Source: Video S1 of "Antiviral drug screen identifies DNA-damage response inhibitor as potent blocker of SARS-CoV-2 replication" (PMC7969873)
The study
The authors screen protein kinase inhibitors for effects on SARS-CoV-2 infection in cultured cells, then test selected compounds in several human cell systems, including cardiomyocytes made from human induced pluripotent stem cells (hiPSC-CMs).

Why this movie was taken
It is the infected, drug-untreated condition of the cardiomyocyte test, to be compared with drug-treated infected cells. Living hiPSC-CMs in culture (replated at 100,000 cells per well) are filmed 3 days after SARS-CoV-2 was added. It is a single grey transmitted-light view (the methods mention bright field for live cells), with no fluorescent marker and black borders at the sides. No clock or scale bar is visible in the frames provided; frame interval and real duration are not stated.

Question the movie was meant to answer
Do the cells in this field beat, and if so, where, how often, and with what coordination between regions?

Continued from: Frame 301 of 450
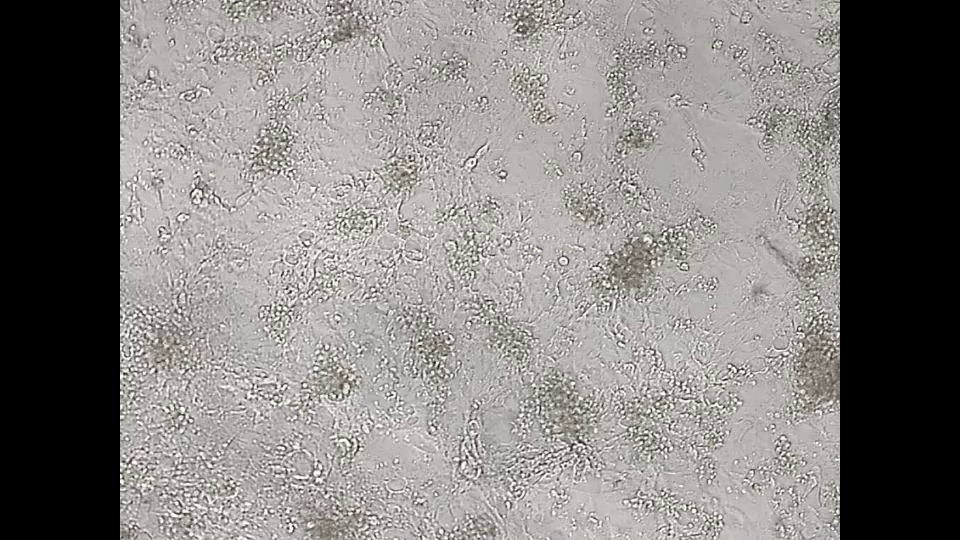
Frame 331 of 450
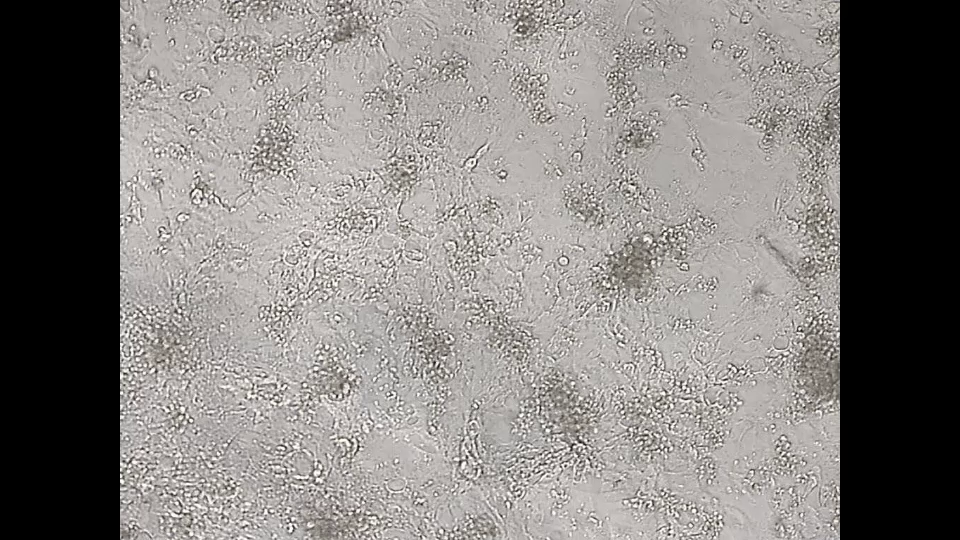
The shared network rests from frame 301 to 331, but islands still beat on their own: the granular strip twitches near frames 306 and 329 and the isolated spindle cell near frame 313. The picture is therefore one of partial coordination. Many cells, including some separated by thin areas, shorten together in the slow beat, while small groups run about four times as fast and out of phase.

That mixture argues against a single shared cause, such as cooling of the dish, as the main explanation for the still areas, because cooling would slow every pacemaker alike. Local differences in coupling, injury or cell type fit better. The mixture also shows that some apparent gaps are probably bridged: flat cells too thin to see well may carry current or tension between the clusters that beat together.

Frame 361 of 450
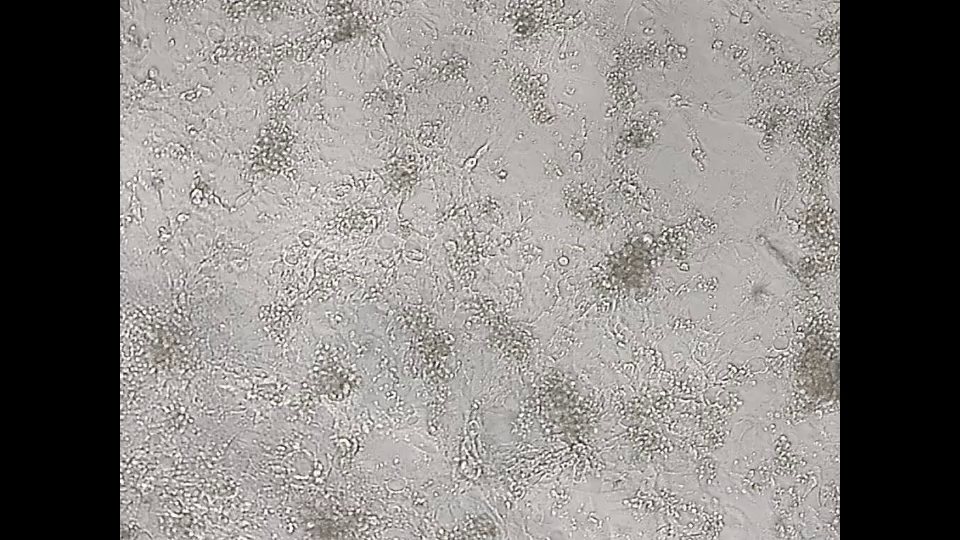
The cardiomyocytes make a fifth shared beat: the movement is half-risen at about frame 340, peaks near frame 345, is half-relaxed by about frame 354 and is almost gone by frame 361. It follows the fourth by about 83 frames. At 30 frames per second, still an assumption, the rate remains about 22 beats per minute.

Its extent is also unchanged. The crowded side and centre shorten, the looser strands below the densest aggregate are pulled slightly later, and the sparsest side shows little beyond what passive drag could give. Constant size and spacing suggest that calcium stores refill adequately between beats. The pacemaker could lie inside this field, near the crowded corner that leads, or beyond its edge, with the wave entering there. Filming neighbouring fields would tell these apart.

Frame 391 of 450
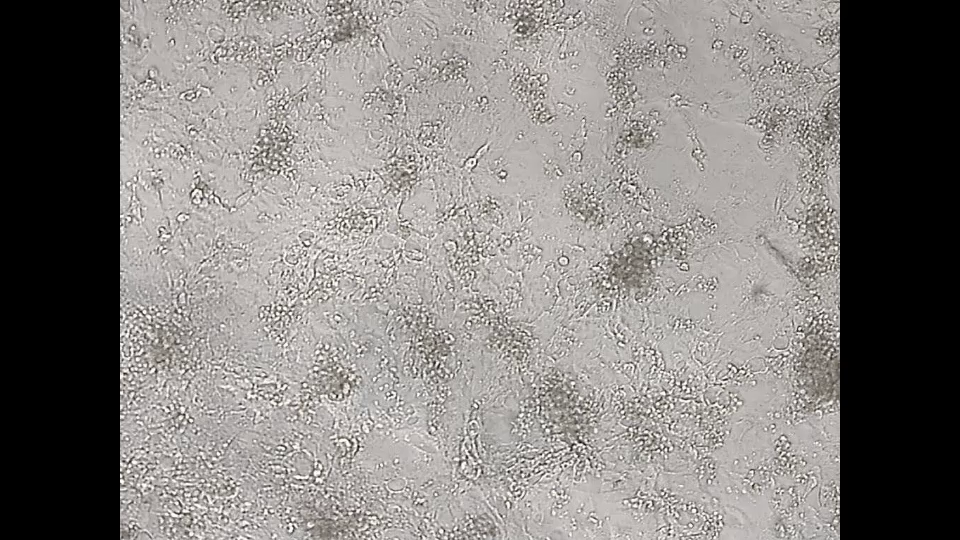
The shared network rests from frame 361 to 391, and its aggregates return to the same relaxed positions as before. The isolated spindle cell twitches near frames 364 and 387, and the granular strip beside the central pair near frame 371, so the fast islands run through the slow pause once more.

The spindle cell is informative because it lies almost alone on a thin area. A myocyte turns sarcomere shortening into directed pull through aligned myofibrils anchored at its ends, and this elongated cell slides along its long axis and back, with little movement around it. It is probably a living myocyte with its own pacemaker, although a flat cell hidden beneath it could be doing the pulling. Many rounded cells nearby do not move: they may have lost anchorage and alignment, or may never have been myocytes.

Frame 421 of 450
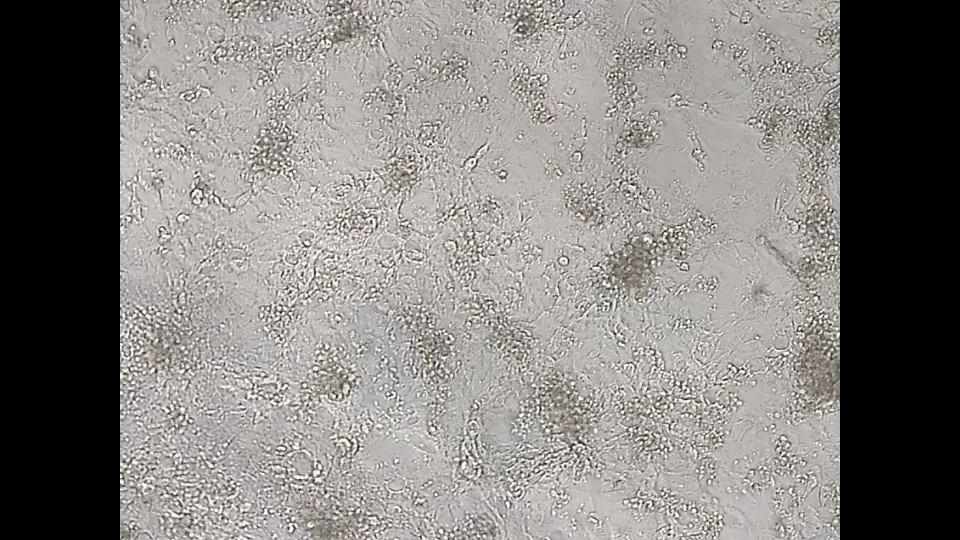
The shared network rests through most of the interval from frame 391 to 421. The next contraction is beginning at the end, in the crowded corner that has led each time, while the central granular aggregate is still relaxed. The granular strip twitches near frame 395 and again near frame 414, and the isolated spindle cell near frame 408, between those two.

Uneven rhythm does not require every poorly beating cell to be infected. In another study, interleukin-6 plus interleukin-1β alone slowed hiPSC-CM beating, and combining them with infection left some regions with no beats (PMC8791272). Such signals from infected or dying neighbours could add to direct damage here, but this is a guess. Virus-inactivated medium from this well, placed on beating uninfected cells, would test it.

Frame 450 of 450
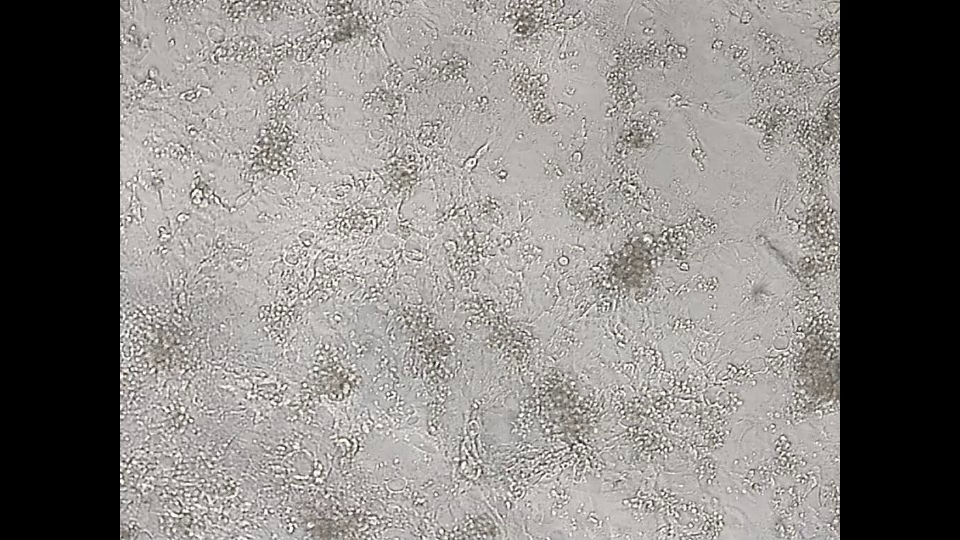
The cardiomyocytes end the movie with a sixth shared beat: half-risen at about frame 423, strongest near frame 428, half-relaxed by about frame 436 and almost at rest by frame 445. It comes about 83 frames after the fifth, so the slow rhythm has held steady throughout. At an assumed 30 frames per second it is about 22 beats per minute. The isolated spindle cell twitches once more near frame 430.

Taken together, this broken culture still beats, weakly and with partial coordination. The crowded side and centre follow one slow rhythm, small islands keep faster clocks of their own, and the sparsest side contributes little or nothing. Poor coupling between surviving patches, uneven injury and mixed cell types could all produce this. The movie does not show that the virus caused it. Uninfected and treated wells filmed alike, with voltage or calcium dye, would locate where excitation fails to spread.

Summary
HiPSC-derived cardiomyocytes beat when spontaneous action potentials open L-type calcium channels, sarcoplasmic reticulum calcium release follows, and sarcomeres shorten. Gap junctions normally spread each beat through a continuous sheet. Here, 3 days after SARS-CoV-2 was added, the culture is already broken at frame 1: rounded, granular cells gather in clusters, with spread, elongated cells and thin or apparently bare areas between them. Yet the cells still beat. Six small shared contractions cross the crowded side and centre, peaking near frames 15, 98, 180, 262, 345 and 428, and fully relax each time. Between them, small islands twitch faster and out of step. Movements reach only about a tenth of a rounded cell's width, so they are easily missed in still frames. No cell visibly rounds up or detaches, so the layout arose before filming. Infection injury probably explains the broken sheet and the uneven rhythm, but replating density and non-myocyte content could contribute.

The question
The cells beat. The shared rhythm has intervals of 82 to 84 frames; if playback is 30 frames per second and real time (neither is stated), that is about 22 beats per minute. Each shared beat starts in the crowded corner and reaches the strands around the curved process five to seven frames later, through conduction, mechanical lag or both. The sparsest side and the densest clumps move little or not at all. Independent rhythms are clearest in an isolated spindle cell and in a granular strip beside the paired central aggregates, each about every 16 to 27 frames. Coordination is therefore partial. The companion movie of the paper shows a dense, continuous sheet beating as one about every 42 frames, with larger movements and no comparable separate islands found. That contrast fits the presumed untreated and berzosertib-treated labels, but one field each, without an uninfected one, cannot prove the cause.

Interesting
1. Spread cells and loose granular bands make most of the movement, while the densest aggregate and the fan-shaped one barely shift. I am confident of the difference and unsure of its reason: clump myocytes may be dead, unanchored or stacked. Live/dead staining with cardiac troponin T and viral nucleocapsid would show which cells remain.

2. The isolated spindle cell slides along its length and back about nineteen times. I am fairly confident that the twitching is real, and less sure whether it comes from its own pacemaker, spontaneous calcium release or a flat cell beneath it. A calcium dye would distinguish these.

3. Several large, ring-shaped outlines lie among the clusters. They could be swollen or vacuolated cells, or spike-driven fusions as reported in other infected cells; ordinary thin cells or gaps in the sheet are equally possible. Confidence is low. Membrane and nuclear dyes, with spike staining and uninfected controls, would distinguish these.

